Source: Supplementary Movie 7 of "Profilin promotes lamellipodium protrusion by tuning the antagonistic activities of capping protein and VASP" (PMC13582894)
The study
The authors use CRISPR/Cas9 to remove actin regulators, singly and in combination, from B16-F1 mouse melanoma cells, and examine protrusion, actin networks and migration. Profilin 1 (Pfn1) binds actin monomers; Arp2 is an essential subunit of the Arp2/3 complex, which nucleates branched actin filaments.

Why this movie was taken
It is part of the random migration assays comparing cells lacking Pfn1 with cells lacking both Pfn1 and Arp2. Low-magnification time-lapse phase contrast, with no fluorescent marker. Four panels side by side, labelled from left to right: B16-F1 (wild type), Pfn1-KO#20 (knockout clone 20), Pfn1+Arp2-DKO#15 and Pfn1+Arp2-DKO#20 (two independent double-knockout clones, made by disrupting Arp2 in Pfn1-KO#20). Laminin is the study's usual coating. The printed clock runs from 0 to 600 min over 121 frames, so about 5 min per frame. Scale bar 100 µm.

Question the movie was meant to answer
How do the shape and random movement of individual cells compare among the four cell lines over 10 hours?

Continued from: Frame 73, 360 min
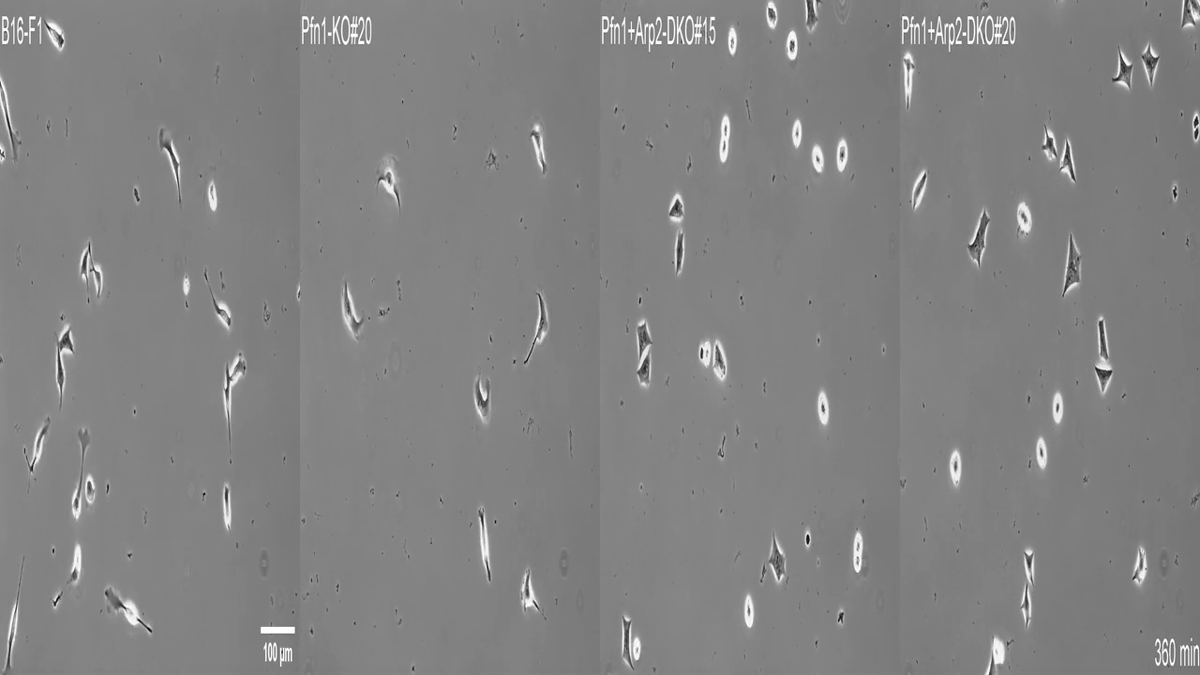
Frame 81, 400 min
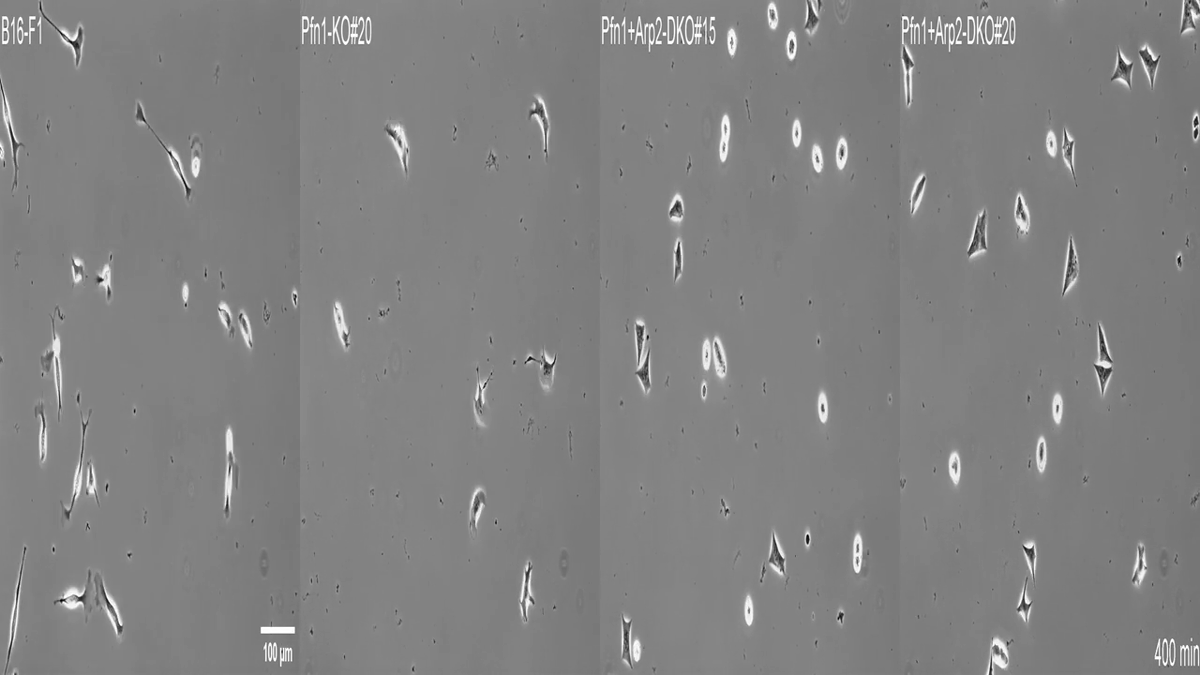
Wild-type cells disperse, then meet new neighbours. A side-by-side pair, probably the recent daughters, separates by 375 min; a fine strand links them until about 395 min, which could be a cytokinetic bridge or an adhesive tether. In another touching pair, one partner moves up to a new neighbour, while the other travels down, releases its upper end and joins a cell end to end. A third cell reverses: its former front stays anchored as a small flat tip, and the body moves away, drawing out a thin process.

Pfn1-knockout cells again couple tail retraction to front renewal. The longest holds its slender shape until about 385 min, then gathers by 395 min into a crescent near its upper end. Another lengthens into an arc before collapsing to an oval, so curved protrusions still form without lasting.

Double-knockout cells largely hold position. In clone 20, an angular cell rounds by about 380 min and an oval neighbour gains corners. Their continued shape changes argue against simple inactivity, pointing instead to poor conversion of protrusion into travel.

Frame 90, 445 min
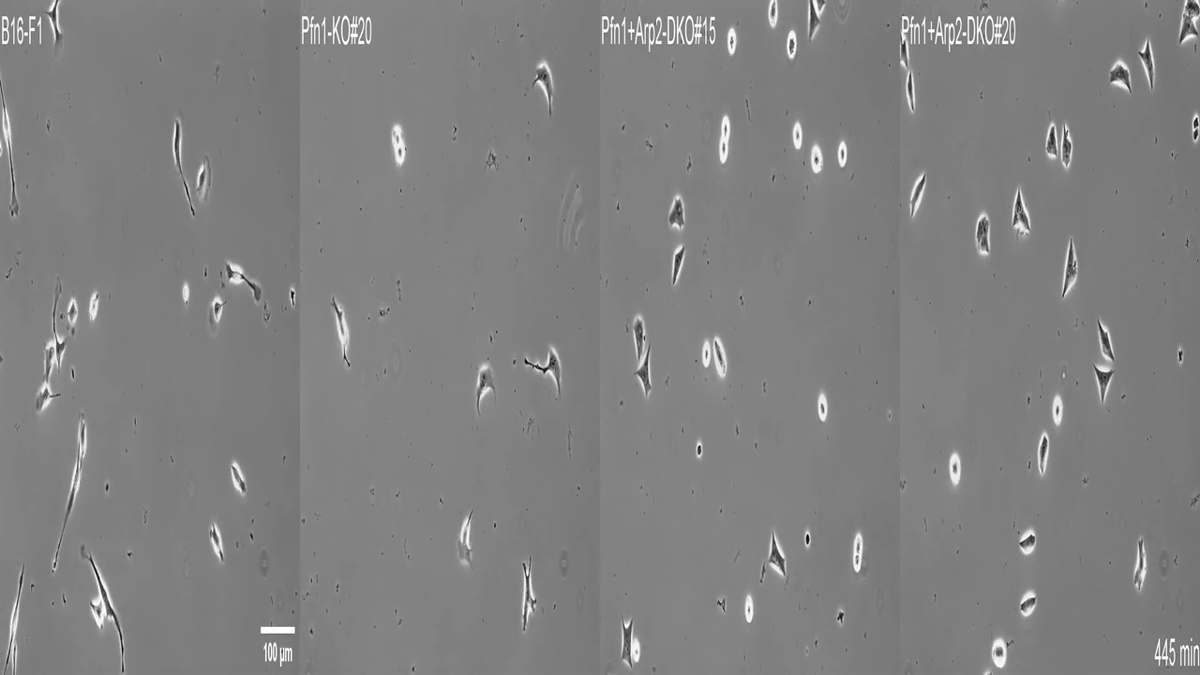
Wild-type cells keep converting contacts and anchored ends into new polarity. The end-to-end pair parts by 430 min: its lower partner pushes out a flat tip, then both gather into compact bodies. One of two adjacent cells draws out a long tail by 415 min, pulls it in by 430 min and moves off behind a flat front. The reversing cell loses its anchored upper tip and by 445 min is broad above with a thin tail below, so its polarity has probably flipped again.

In the Pfn1 knockout, a crescent rounds between 405 and 420 min, still held by a thin retraction fibre, and is two-lobed by 430 min. This sequence fits mitosis and cytokinesis better than simple retraction, though the daughters have not yet respread. Others rebuild crescents, one with modest displacement.

In clone 20, two angular cells contract into ovals by about 430–440 min while a round cell gains corners, all nearly in place. Another develops a domed edge without travelling, so a convex outline alone does not establish a working lamellipodium. Clone 15 barely changes.

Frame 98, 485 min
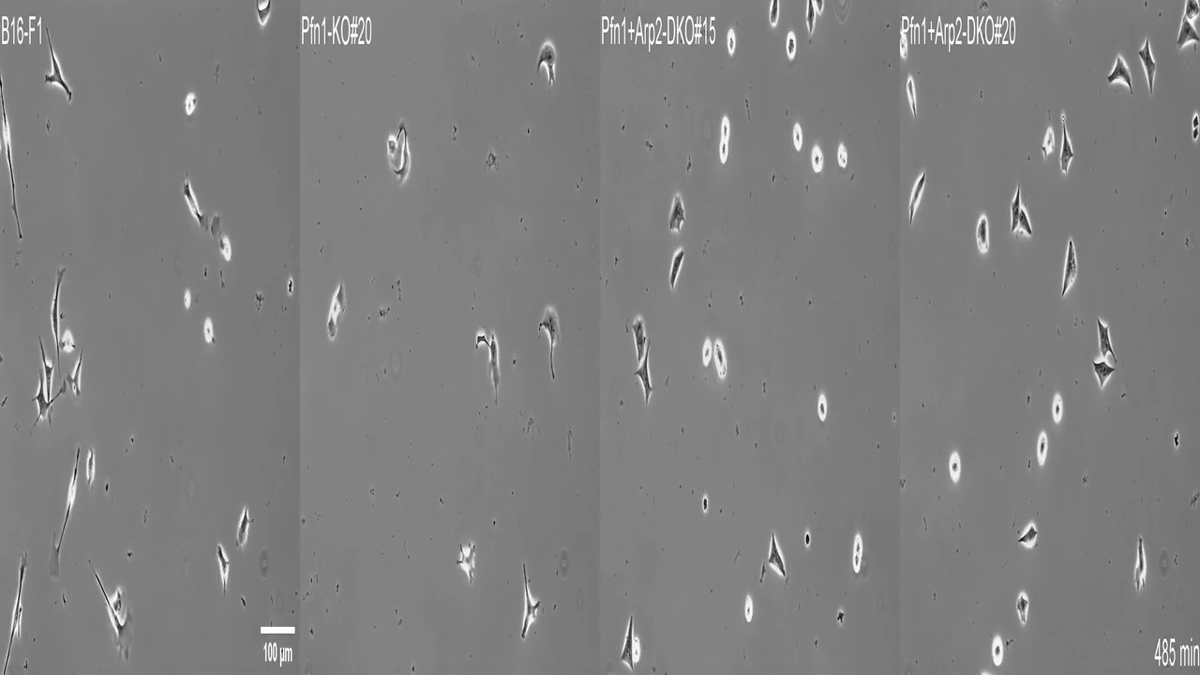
Wild-type cells again part and repolarise, with adhesion and contraction setting the pace. The long lower cell resolves by 460 min into two, so what I treated as one stretched cell was probably an overlapping pair; the upper partner gathers into an oval, while the lower spreads a flat tip. Nearer the top, a slender cell rounds by about 465 min and its neighbour lengthens toward another cell that is shortening to meet it.

One Pfn1-knockout cell rotates its front: a flat protrusion forms at its upper end by 460 min, shifts to the side by 480 min, then gives way to one at the lower end, so protrusion yields little net travel. A neighbour retracts its branched process and moves behind a broad front, trailing a tail. The two-lobed cell respreads by about 460 min, some 30 min after pinching, as two bodies that curl against each other with thin, curved edges, strongly supporting division.

In clone 20, a cell that had long been round flattens and by 455–465 min shows a boundary between two angular halves, probably sisters spreading late. Others sharpen corners or round up in place, and clone 15 barely changes. Shape change without Arp2 still does not become travel.

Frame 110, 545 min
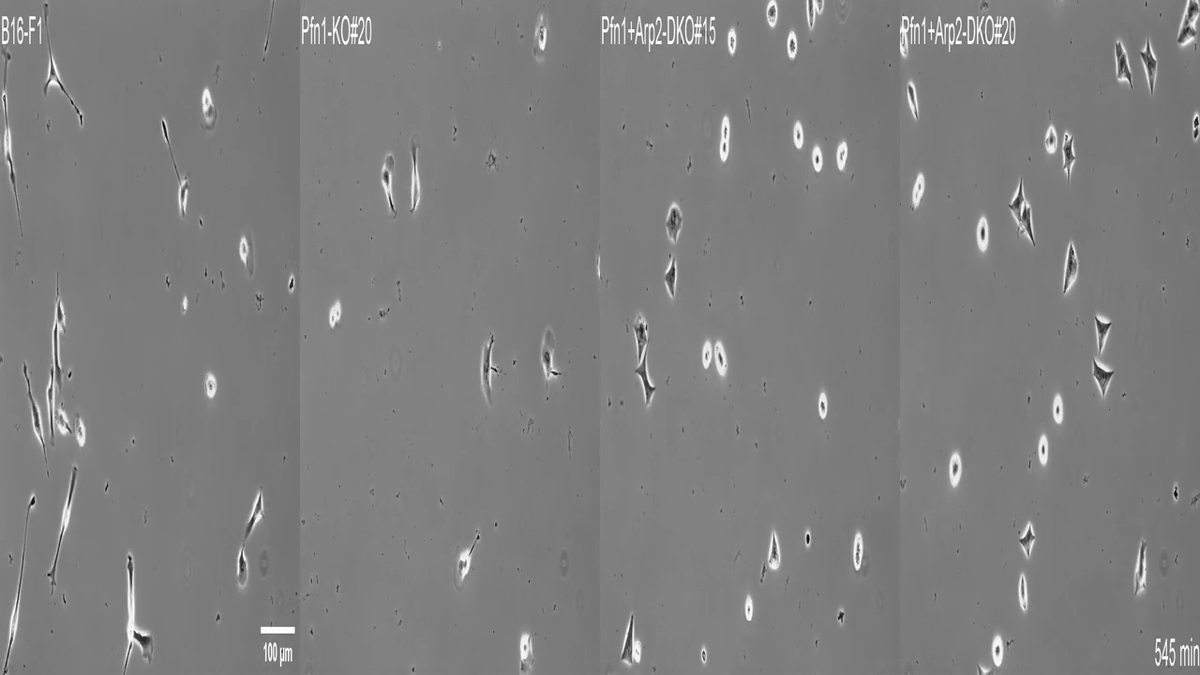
Pfn1-knockout daughters now separate, confirming the division suspected earlier: the two bodies pull apart from about 515 min, stay linked by a strand near 530 min and lie side by side as curved cells by 545 min. Cytokinesis therefore completes without Pfn1. A second cell rounds by 520–525 min and is two-lobed by 540 min. Nearby, one cell stretches into an arc, collapses by 515 min and rebuilds a broad curved edge; another compacts, then regrows an arc, so fronts remain renewable but brief.

Wild-type cells still turn contact and extension into travel. Two join end to end until about 525 min, then part, one trailing a long, thin tail. The oval cell lengthens, moves up to the cluster and compacts there. Its former partner loses its flat tip by 515 min with little displacement, so a lamellipodium alone does not guarantee translocation.

In clone 20, a slender cell pulls in its ends by 520 min, rounds and becomes two-lobed by 535 min, another division without Pfn1 or Arp2. Touching angular cells separate slightly. Clone 15 mostly gains corners in place; one tiny body travels steadily, probably drifting passively.

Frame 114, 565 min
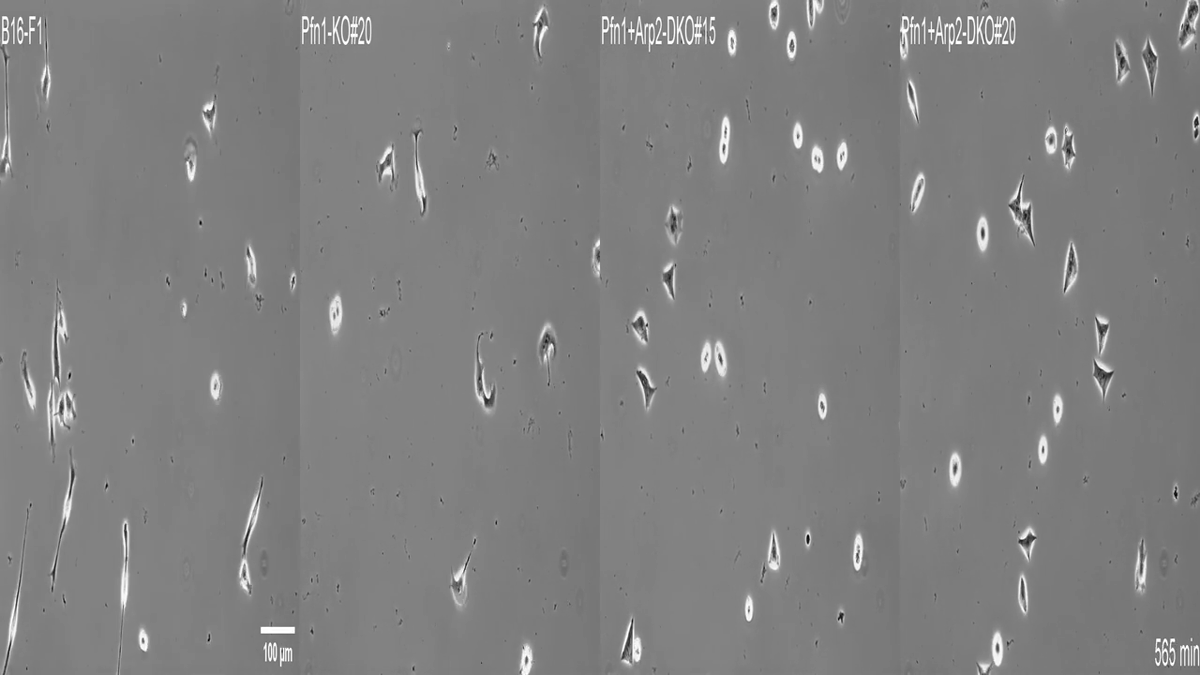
Wild-type cells again use tail release to reverse direction. The cell with the long, thin tail pulls it in within about 10 minutes, then moves its body toward the side the tail had occupied, suggesting that contraction reset its polarity. The three-pronged cell loses its side process by 560 min and compacts. The T-shaped figure near the bottom resolves into a slender cell and a separate one that rounds by 565 min, so it was probably two touching cells. The slender cell's flat upper tip grows and disappears within about 15 minutes.

Pfn1-knockout cells keep rebuilding fronts: one forms a domed edge opposite a thin tail, another broadens ahead of its tail, and the long arc becomes J-shaped, broad at its lower end. The separated daughters remodel but stay close, the newer two-lobed pair begins to flatten, and a third cell has withdrawn its processes into a sphere by 565 min, possibly entering mitosis.

In clone 15, the second sister pair parts by about 560 min as both cells shorten, nearly in place. In clone 20, the two-lobed cell elongates but stays bright and thick, and little else changes. Without Arp2, contacts can release without driving dispersal.

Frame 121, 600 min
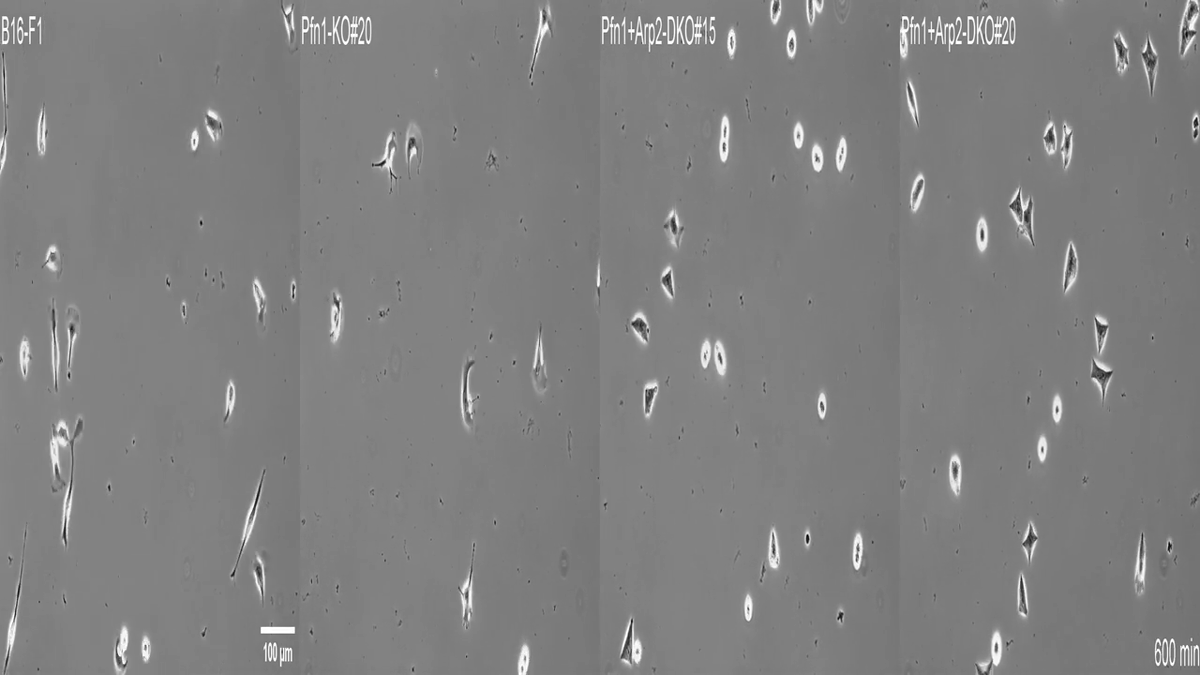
Wild-type cells end the movie by dispersing from a crowded group: one pushes a flat front upward by 575 min, breaks from its slender neighbour by 590 min and rounds above it, while another climbs out behind a broad front, trailing a tail. A rounded cell protrudes downward within 5–10 min, then moves slightly and draws out a tail. The long lower cell collapses toward its lower end.

In the Pfn1 knockout, the slender cell retracts between 580 and 590 min and fans out near its upper end; the J-shaped cell becomes a broad crescent. The domed cell flips its front to the opposite end, again limiting net travel. The rounded cell becomes two-lobed by 590 min, a third division in this field.

Clone 15 shortens one angular cell; clone 20 spreads a round cell into corners, both in place. Clone 20's last dividing cell is still bright and barely spread, an hour after it pinched.

Over 10 hours, then, Pfn1 loss leaves renewable fronts and crawling, with a median displacement of about 33 µm per hour against 38 µm in wild type. Additional Arp2 loss leaves adhesion, contraction and division but only about 3–4 µm per hour in both clones. Arp2/3 networks therefore probably drive the motility remaining without Pfn1, although no Arp2-only cells are shown to separate the two effects.

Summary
B16-F1 cells crawl by extending an actin-driven front, gripping the substrate and contracting the rear; Arp2/3 builds branched actin and Pfn1 supplies monomers. Wild-type cells repeat this cycle throughout, but polarity is labile. Ends compete, tails stretch and release (a hair-thin one at 325 min), and cells meet and part. One clearly divides at 325–345 min, another at about 185 min, and two more probably do. By 600 min their arrangement is largely changed.

Pfn1-knockout cells still build broad, curved fronts, including a thin fan at 275 min. Fronts collapse and re-form, sometimes within 5–10 min, and often flip direction, limiting net travel. Three cells pinch in two, at about 430, 540 and 590 min.

Double-knockout cells round up, spread, sharpen corners and retract long points, mostly in place, and clone 15 keeps more compact cells. Both clones divide: two clone 15 cells pinch at about 195 and 210 min, and clone 20 cells at about 65 and 535 min, with two further probable pairs. Much of the rounding and spreading at 170–280 min in clone 15 is mitosis, not failed crawling. Adhesion, contraction and cytokinesis persist, but sustained fronts and dispersal do not appear.

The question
The movie answers clearly for the double knockouts, less so for Pfn1 loss alone. Wild-type cells are often slender or branched; Pfn1-knockout cells are more often crescent-shaped or fan-like and reverse often. Median one-hour displacement is about 38 µm in wild type, 33 µm without Pfn1, and 3 and 4 µm in double-knockout clones 15 and 20, whose cells are rounded or angular. After one hour, cells still cover about 30% of their former area in the first two lines but over 80% in both double knockouts. The Pfn1 effect is small here; the study's Supplementary Movie 2 shows a larger reduction in three Pfn1-knockout clones. Comparing 0, 190, 325, 485 and 600 min shows the contrast best. Branched actin therefore probably drives the motility left without Pfn1. There are few cells, one field per line and no Arp2-only control; Arp3-depleted fibroblasts keep near-normal speed but explore less space [PMC7882613], so the near-arrest here may need both losses.

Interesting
1. Double-knockout daughters respread slowly. From pinching to flat, distinct cells takes about 55–85 min in three traced divisions, and the late clone 20 one is unfinished after 65 min, against about 20–45 min in wild-type and Pfn1-knockout cells. Two other clone 15 ovals, two-lobed by about 10 and 90 min, never respread. Arp2/3-driven spreading may speed mitotic exit; weak adhesion or poor health are alternatives. Confidence is moderate in the delay, low in the cause. Labelling DNA and midbodies, a viability dye and Arp2 rescue would test it.

2. Pfn1-knockout fronts look broader and more curved than many wild-type fronts. Monomer use may shift from formins and Ena/VASP toward Arp2/3, with adhesion or contractility changes as an alternative. Confidence in the shape difference is moderate, in the mechanism low. Blind shape scoring, Arp2/3 and VASP staining, Pfn1 re-expression and acute CK-666 would help.

3. Double-knockout cells split between persistently round and angular states, and some switch in each clone. Division explains some rounding, but several cells stay round for hours without splitting. Adhesion, cell-cycle state or clonal history could set this. I am confident of the coexistence, not its cause. Adhesion and cell-cycle reporters, varied laminin density and Arp2 rescue in both clones would separate these.

